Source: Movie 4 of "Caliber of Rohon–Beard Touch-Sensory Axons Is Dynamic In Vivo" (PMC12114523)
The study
The authors measure the caliber (cross-sectional diameter) of the peripheral axons of Rohon–Beard neurons in living, anaesthetised zebrafish embryos, using membrane labels and super-resolution microscopy. These axons grow in the skin between the outer periderm and the underlying basal epithelial cells.

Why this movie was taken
To look at an axon and the skin cells it touches at the same time. Basal cells already in a rounded, mitotic state were picked by eye and filmed at once. Magenta: Rohon–Beard axons, membrane label mRuby-CAAX (Isl1[ss]:lexA, lexAop:mRuby-caax). Green: basal keratinocytes, EGFP-PLCδ-PH, a membrane lipid marker (tp63:Gal4VP16; UAS:egfp-plcδ-ph). Green expression is variegated, so it differs between cells. No drug or mutation is mentioned. Single panel, ZEISS LSM 980 with Airyscan, about 28°C, one frame every 5 min, 10 frames. The printed clock is in hours postfertilization, 30.33 to 31.08 hpf. Scale bar 5 µm.

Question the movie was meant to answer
What happens to the shape of the skin cell and of the axon in contact with it over this period, and does the axon's thickness or outline differ between places or times?

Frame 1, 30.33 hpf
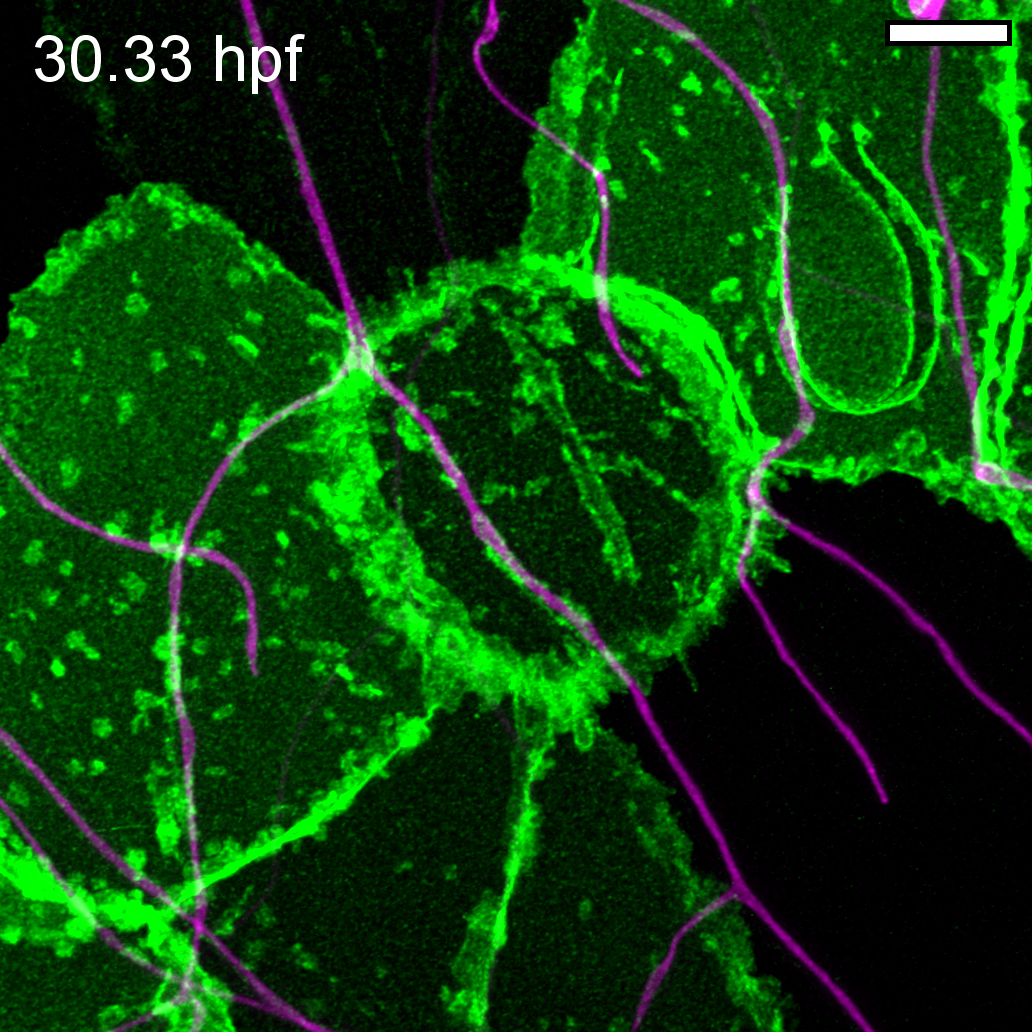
Rohon–Beard neurons detect touch through peripheral axons that branch between the periderm and the basal keratinocytes, so each axon rests on living cells that still divide. mRuby-CAAX outlines the axons, and EGFP-PLCδ-PH binds PI(4,5)P2 in the basal cells' plasma membrane. A basal cell entering mitosis normally loosens its attachments, stiffens its actomyosin cortex and rounds up, then cleaves in two. The experiment asks whether an axon in contact with such a cell is deformed or changes caliber.

The central cell, about 17 µm across, is already rounded. Its PH signal forms a broad rim, probably steep side walls seen in projection, while its flatter neighbours keep angular outlines. Fine projections fringe the rim and may be microvilli or retraction fibres. The cell has no cleavage furrow, so it has probably not begun cytokinesis; without a chromosome marker its exact stage is unknown.

One axon branches at this cell's edge, and one branch runs across the cell and beyond it. That branch is continuous and gently bent, about 0.5 µm wide over the cell against 0.4 µm beyond it, with a swelling of up to 0.8 µm mid-cell. A second axon branches on the opposite rim, another ends over the cell, and a thinner, much fainter axon runs along its flank and forks there. PH-labelled membrane follows parts of the crossing axon, as expected of the PI(4,5)P2-rich domains known to form beneath these axons (PMC6450671). Paired membrane lines over this cell and in a neighbour may be folds, or may hold unlabelled axons, since label strength clearly varies.

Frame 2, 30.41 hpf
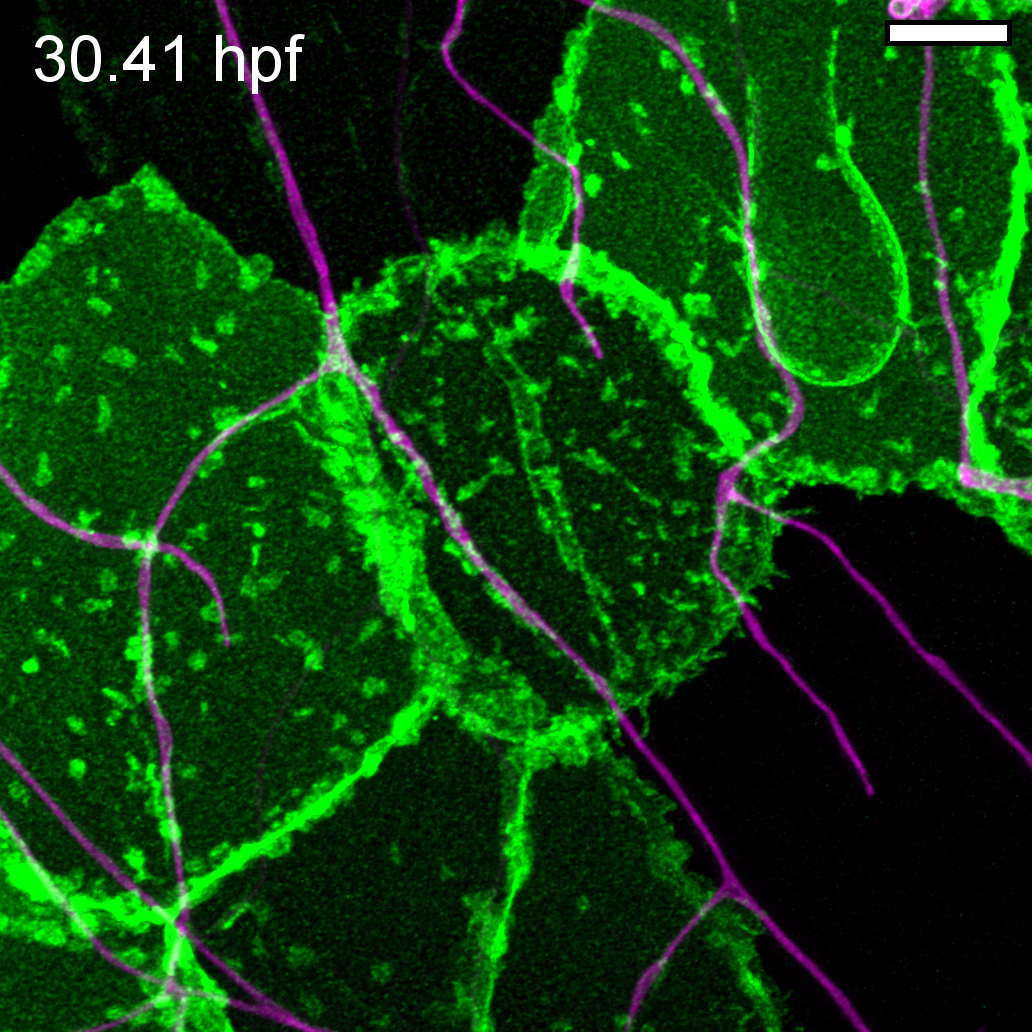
The dividing cell is changing shape but has not yet cleaved. It lengthens roughly parallel to the axon branch crossing it, its far pole advancing about 1–1.5 µm, while the flank beside the labelled neighbour draws in and straightens. There is still no furrow. Anaphase elongation would fit, as cortical tension redistributes before cytokinesis.

The second axon's branch point, which had sat at the cell's rim, now lies 1–2 µm inside it. Most of this is not spreading of the cell: the upper axons shift together by about 1–1.3 µm, including one over the labelled neighbour away from the division, while distant basal borders stay still. Movement between the layers is therefore the simpler reading.

The crossing axon stays continuous and keeps its course, with a slightly straighter path, so it probably accommodates the deformation under it. Its mid-cell swelling is less distinct because its upper half has become beaded, at about 0.5 µm on average; its caliber remains uneven. Intermittent PH signal along it still suggests close apposition.

The paired membrane lines over the dividing cell now run farther, and those in the neighbour have drawn together into mostly one line that extends upward. Membrane folds are therefore remodelling within minutes, in a non-rounded cell too; whether they hold unlabelled axons is unknown.

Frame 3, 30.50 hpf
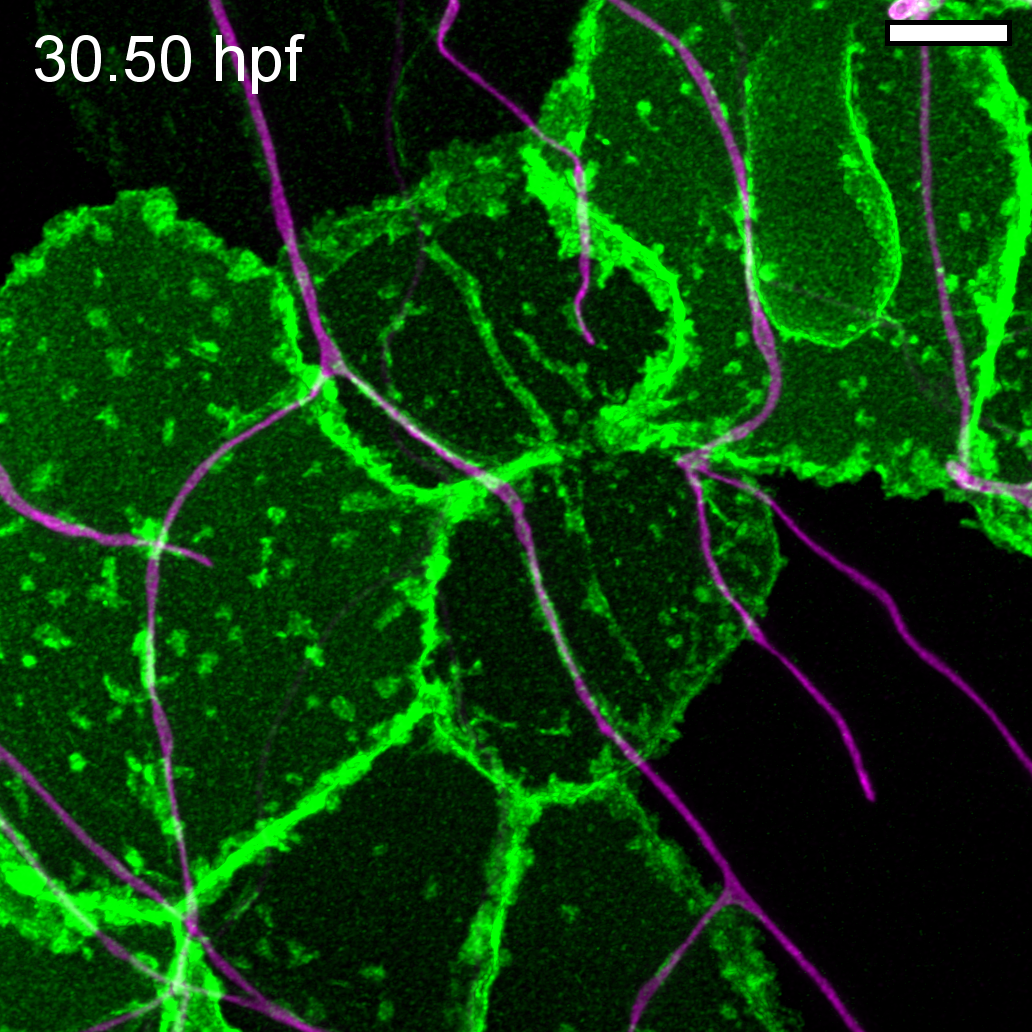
The basal cell has entered cytokinesis: within five minutes a furrow has cut in from both flanks across its long axis, leaving two rounded halves joined across a gap of about 2 µm in the PH signal. This supports anaphase elongation in the last interval. An actomyosin ring probably drives it, and neighbouring cells' membranes follow the cleft inward. PH-labelled surface patches are sparser, perhaps because folds are supplying membrane to the new surfaces, whereas the PH signal along the crossing axon becomes stronger and more continuous.

The crossing axon stays continuous but is drawn inward about 2–3 µm where it meets the furrow, turning a gentle curve of about 15° into a kink of about 36°. Its broad spot at the kink, about 0.6–0.7 µm, lies where the mid-cell swelling already was, so the furrow need not have made it. The stretches on either side slim from about 0.4–0.5 µm to 0.35 µm and lose their beads, while nearby axon off the cell is unchanged. Local stretch, or the flattening surface beneath, could do this.

The pull reaches other axons. The fainter axon on the flank bends sharply toward the furrow, its fork moving in by about 2 µm, and the second axon's branch point on the opposite flank also moves inward. Attachment to the dividing cell or its neighbours probably transmits the force. Away from the cell, a hooked ending over the labelled neighbour shortens by about 3.5 µm and straightens, probably ordinary tip retraction.

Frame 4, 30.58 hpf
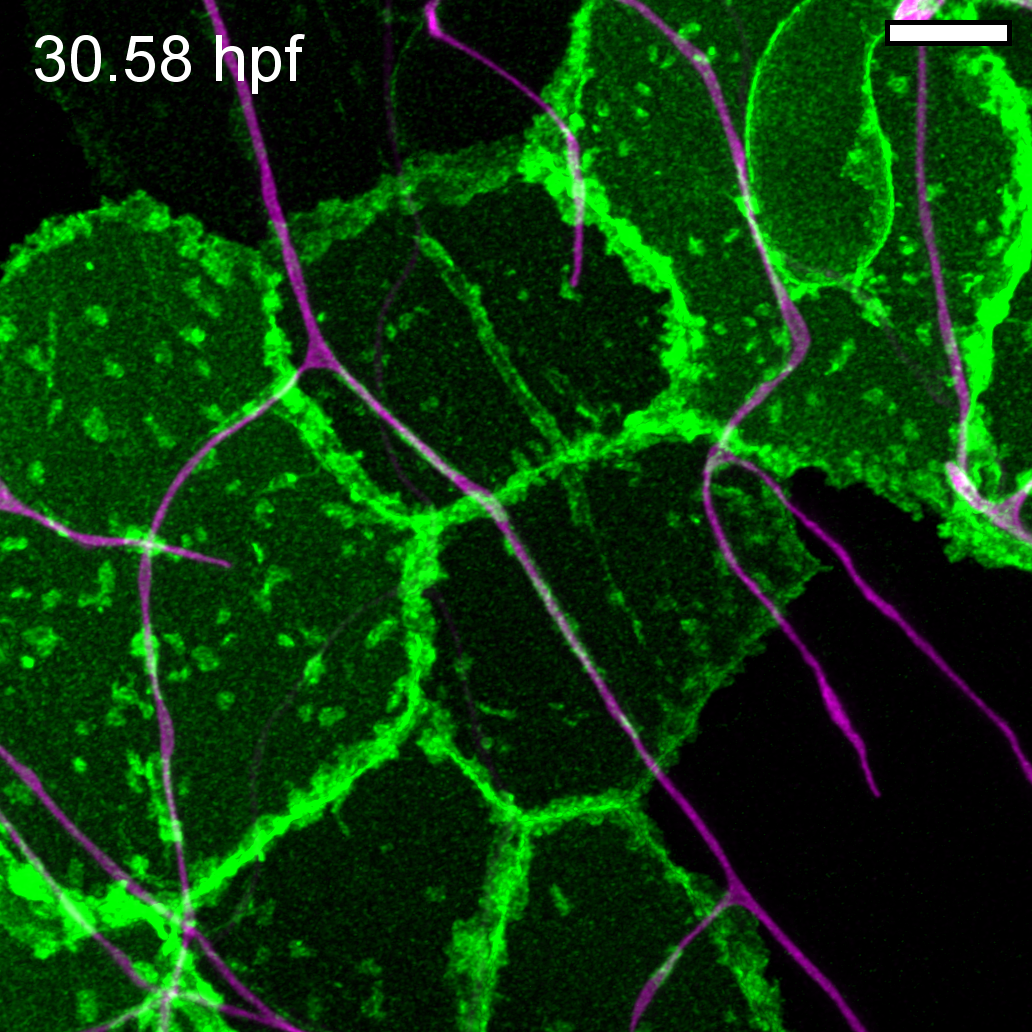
The basal cell has finished ingression: PH-labelled membrane now spans the former gap, so a continuous border of about 12 µm separates two daughters. Abscission cannot be judged without a midbody marker. The daughters are already spreading and becoming more angular. The cleft opens outward, by about 3 µm on the flank facing the second axon, as they press against each other and lengthen their shared border. Ring tension is probably giving way to new adhesion and re-flattening.

The crossing axon recoils: its kink softens from about 36° to 17°, close to its bend before cleavage. The swelling persists at the new border, up to about 0.65 µm, while the branch over each daughter is straight, fairly even and still slim, below 0.4 µm. The second axon's branch point moves back outward by about 1 µm, supporting mechanical coupling, while its bend upstream sharpens and broadens. The fainter axon hardly recoils; it stays bowed toward the place where the new border meets the labelled neighbour, so it may follow the altered cell outline there rather than spring back.

The axon ending over the upper daughter has shortened by about 2 µm, perhaps from retraction or displacement. The membrane fold still runs across both daughters, so cleavage did not erase it.

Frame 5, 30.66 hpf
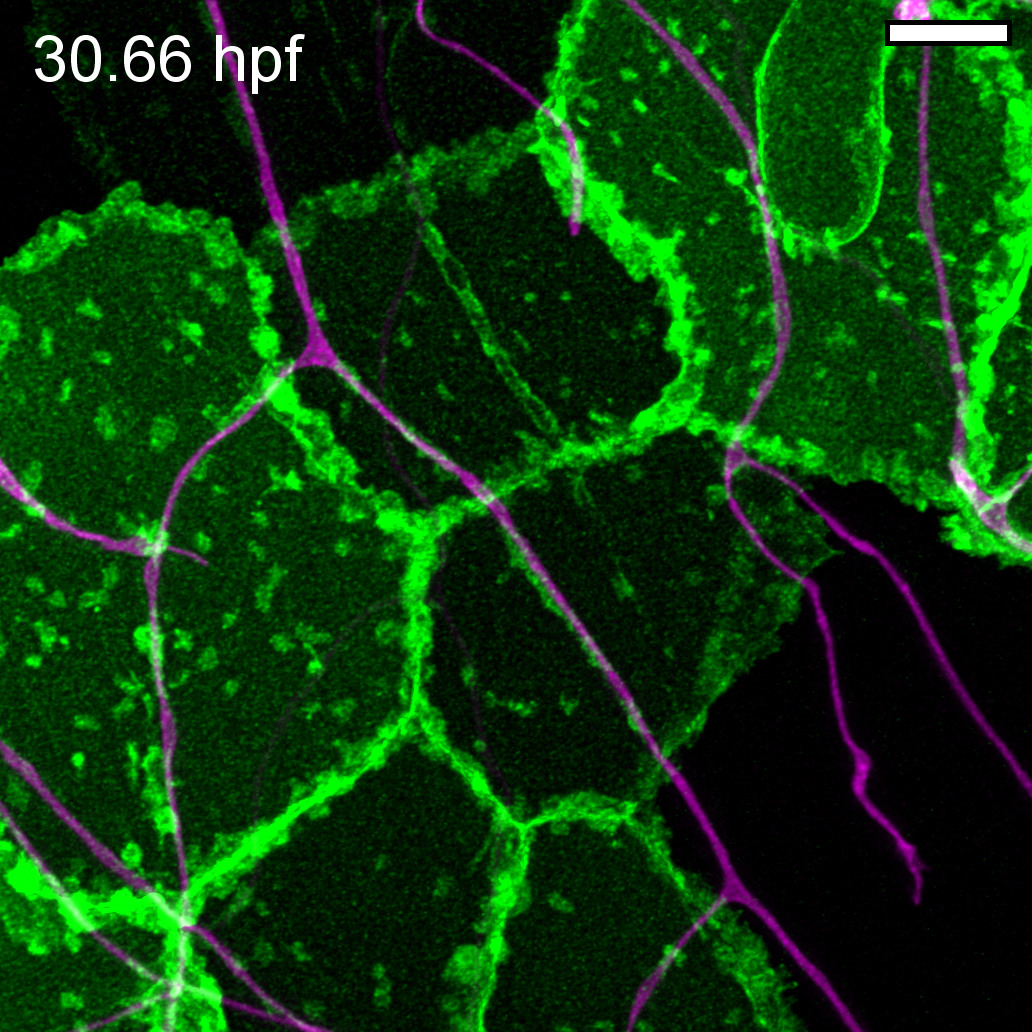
The daughters are now settling rather than changing shape quickly: their shared border stays about as long and keeps its course, as expected when junctions stabilise after cleavage. The crossing axon keeps only a shallow bend, about 14°, no more than before cleavage, so the furrow's kink reversed within about ten minutes. Its swelling at the border remains, about 0.6 µm, and the stretches beside it stay near 0.4 µm, so the uneven caliber outlasts the kink. The PH-labelled track over the lower daughter is nearly as strong as before but now lies about 0.3 µm beside the axon, which looks like a small shift between layers rather than lost contact.

The second axon's branch point moves outward by nearly another 1 µm, and its sharp, broad bend opens into a smoother, narrower curve. Release of cleavage tension could explain this, as could withdrawal of the smooth membrane-bounded domain beside it, by about 2 µm.

One of its branches extends roughly 4–5 µm beyond the lower daughter, becoming wavy with a local swelling, while the axon ending over the upper daughter shortens another 2 µm; tip growth and retraction probably continue independently of division. The fold persists in the upper daughter but has largely vanished from the lower, so its survival through cleavage was only temporary there.

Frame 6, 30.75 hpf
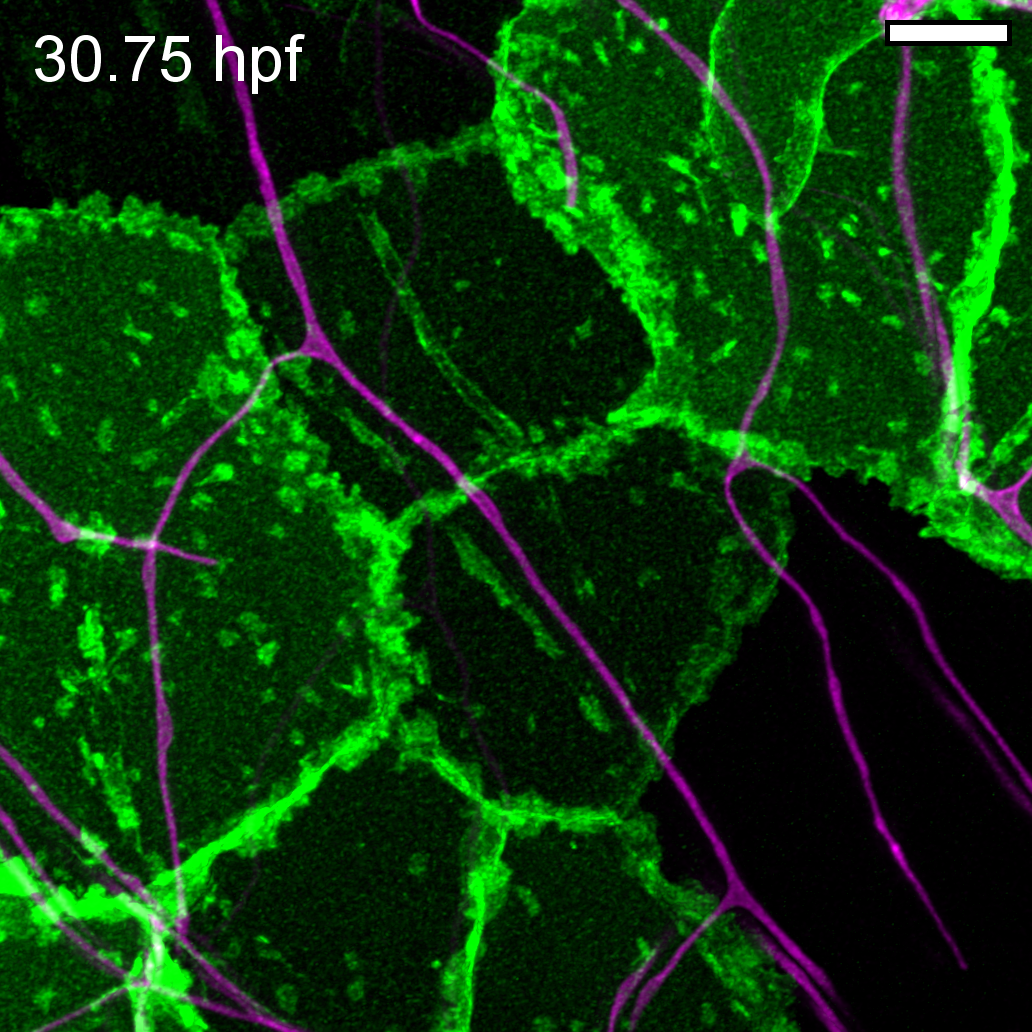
The daughters remain settled: their shared border stays about 12 µm long, and the crossing axon stays smooth, with no renewed kink. The basal membranes have shifted together, by roughly 1–1.5 µm, relative to most axons. Real slippage between layers is possible, but doubled axon outlines near the unlabelled cell suggest embryo movement during acquisition, which also makes caliber unreliable there.

PH-labelled tracks now lie beside, and run parallel to, the crossing axon in both daughters, about 1.2–1.4 µm away, and another lies beside the axon over the neighbouring cell. The offset exposes them as features of the basal membrane, not signal from the axon. In other zebrafish skin, PI(4,5)P2-rich lines form beneath Rohon–Beard axons and often do so by 32 hpf, before ensheathing channels are evident by electron microscopy (PMC6450671). These tracks are probably such early axon-associated domains; whether they are also grooves cannot be told here.

The second axon's wavy branch extends about 3–4 µm and straightens, its earlier swelling reduced to a small bright spot. Tip-generated tension could do both. The smooth domain nearby loses its rounded end, its walls now tapering toward the axon.

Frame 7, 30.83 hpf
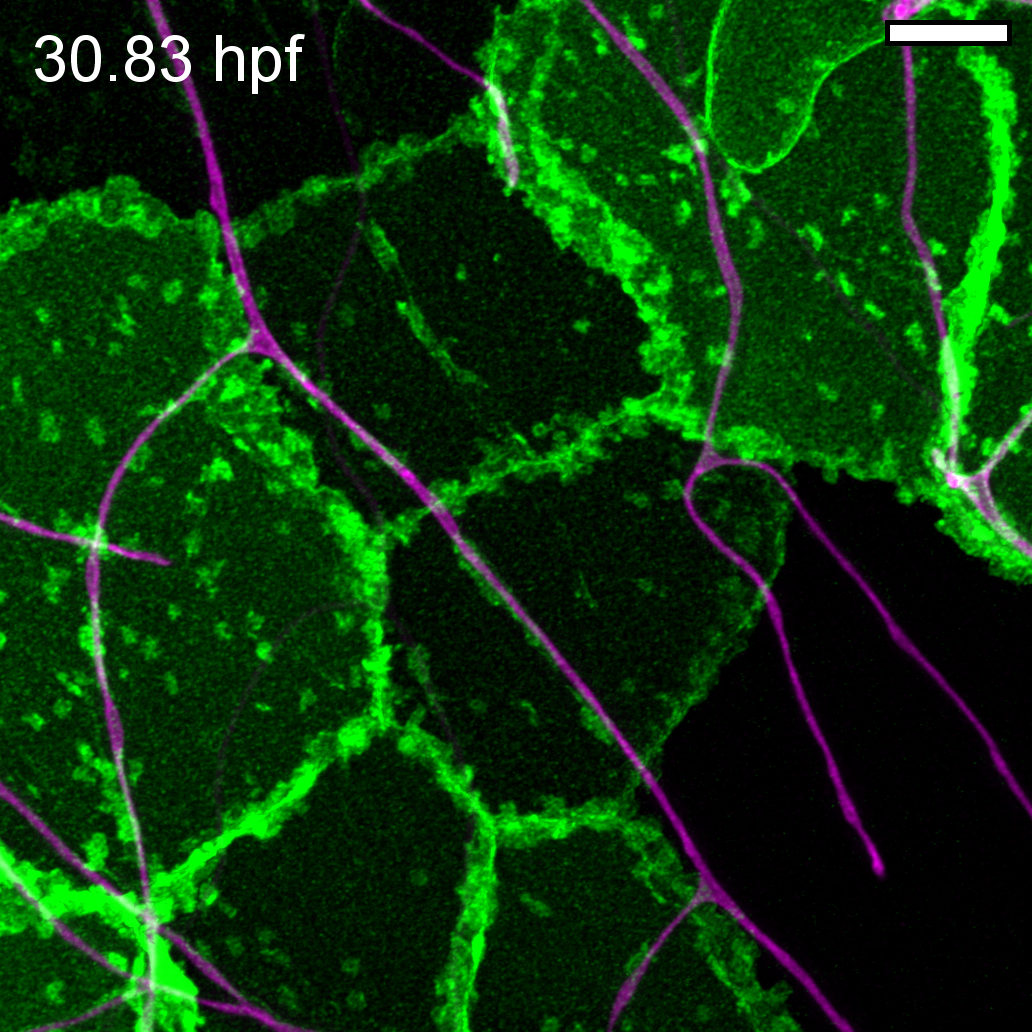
The daughters stay joined along a border that has lengthened to about 13.5 µm, while axons and basal membranes come back into register. The axons now shift by roughly 1–2.5 µm in the same direction the basal layer moved in the last interval, while basal borders barely move, so the axons catch up rather than the basal layer returning. PH-labelled membrane again overlaps the crossing axon through much of both daughters. The offset was therefore probably a brief lag during embryo movement rather than lasting slippage, and the realignment supports the idea that the tracks belong to the axons' contact sites.

The crossing axon remains unkinked, its bend down to about 8°. It is still broader near the shared border, about 0.6 µm at most against 0.4 µm on either side, so division has left neither a break nor a constriction at the border.

The second axon's free branch, which had been growing, now retracts by about 4–5 µm relative to its own branch point, more than the shift explains, and its tip ends in a small bulb. The fold in the upper daughter shortens and breaks into patches, perhaps flattening or fading from view. The neighbouring smooth domain regains its rounded end, so its taper was temporary.

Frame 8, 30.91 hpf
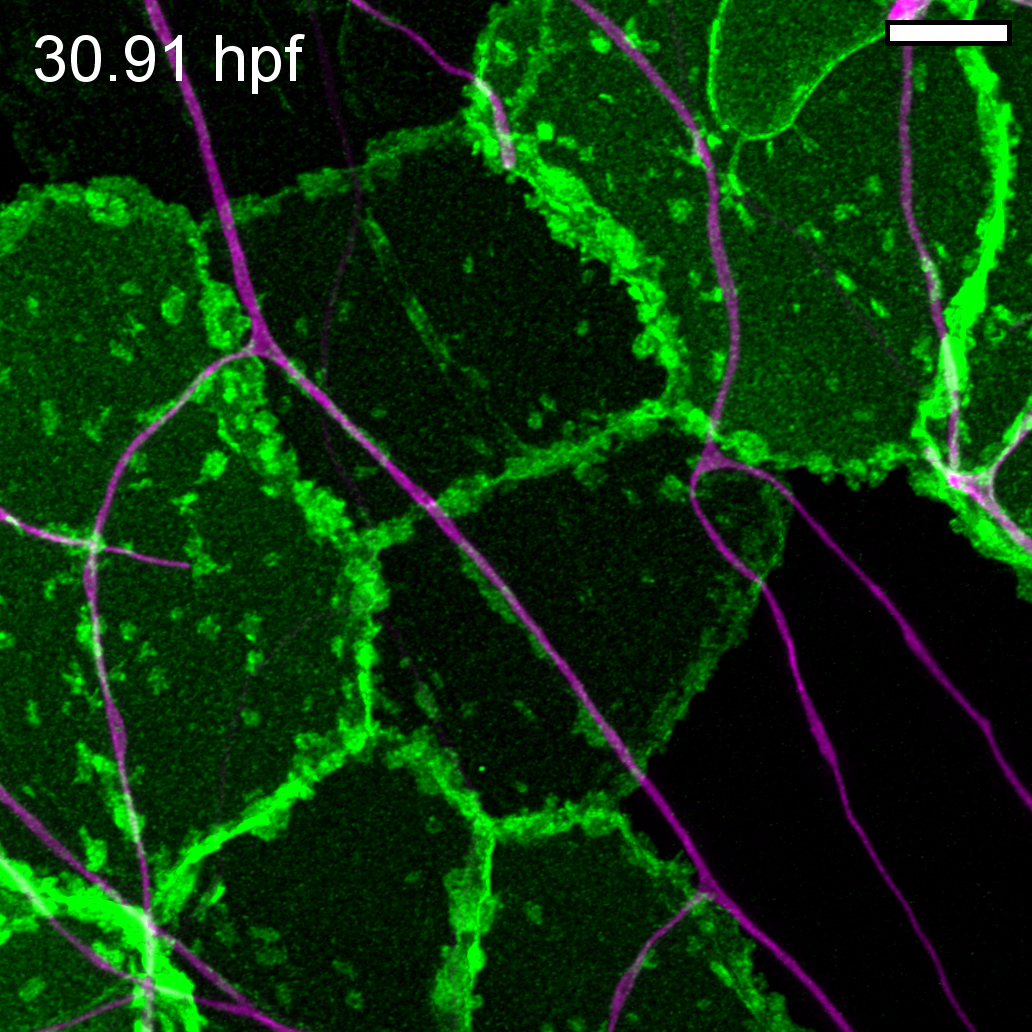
The second axon's free branch is growing again: where it ended in a small bulb, it now continues as a thin process about 7 µm farther and leaves the field. That is about 1.5 µm/min or more, so the last retraction was a brief reversal, typical of an exploring tip. A fusiform swelling remains behind the new, slimmer stretch, perhaps membrane or cargo feeding the advance.

The daughters keep their angular shape, but their shared border has lengthened further, to about 14 µm from 12 µm soon after cleavage, so contact between them is still expanding slowly. Their border with the labelled neighbour shifts outward by roughly 0.6 µm, possibly slight spreading or residual movement. The crossing axon is now almost straight, only modestly broader near the shared border. A similar swelling persists on the neighbour's axon, away from the division, so uneven caliber does not require a dividing cell.

The fold in the upper daughter is faint but still traceable. The smooth domain withdraws about 1 µm, its end flattening and trailing a thin PH-labelled strand, as if still tethered near the axon.

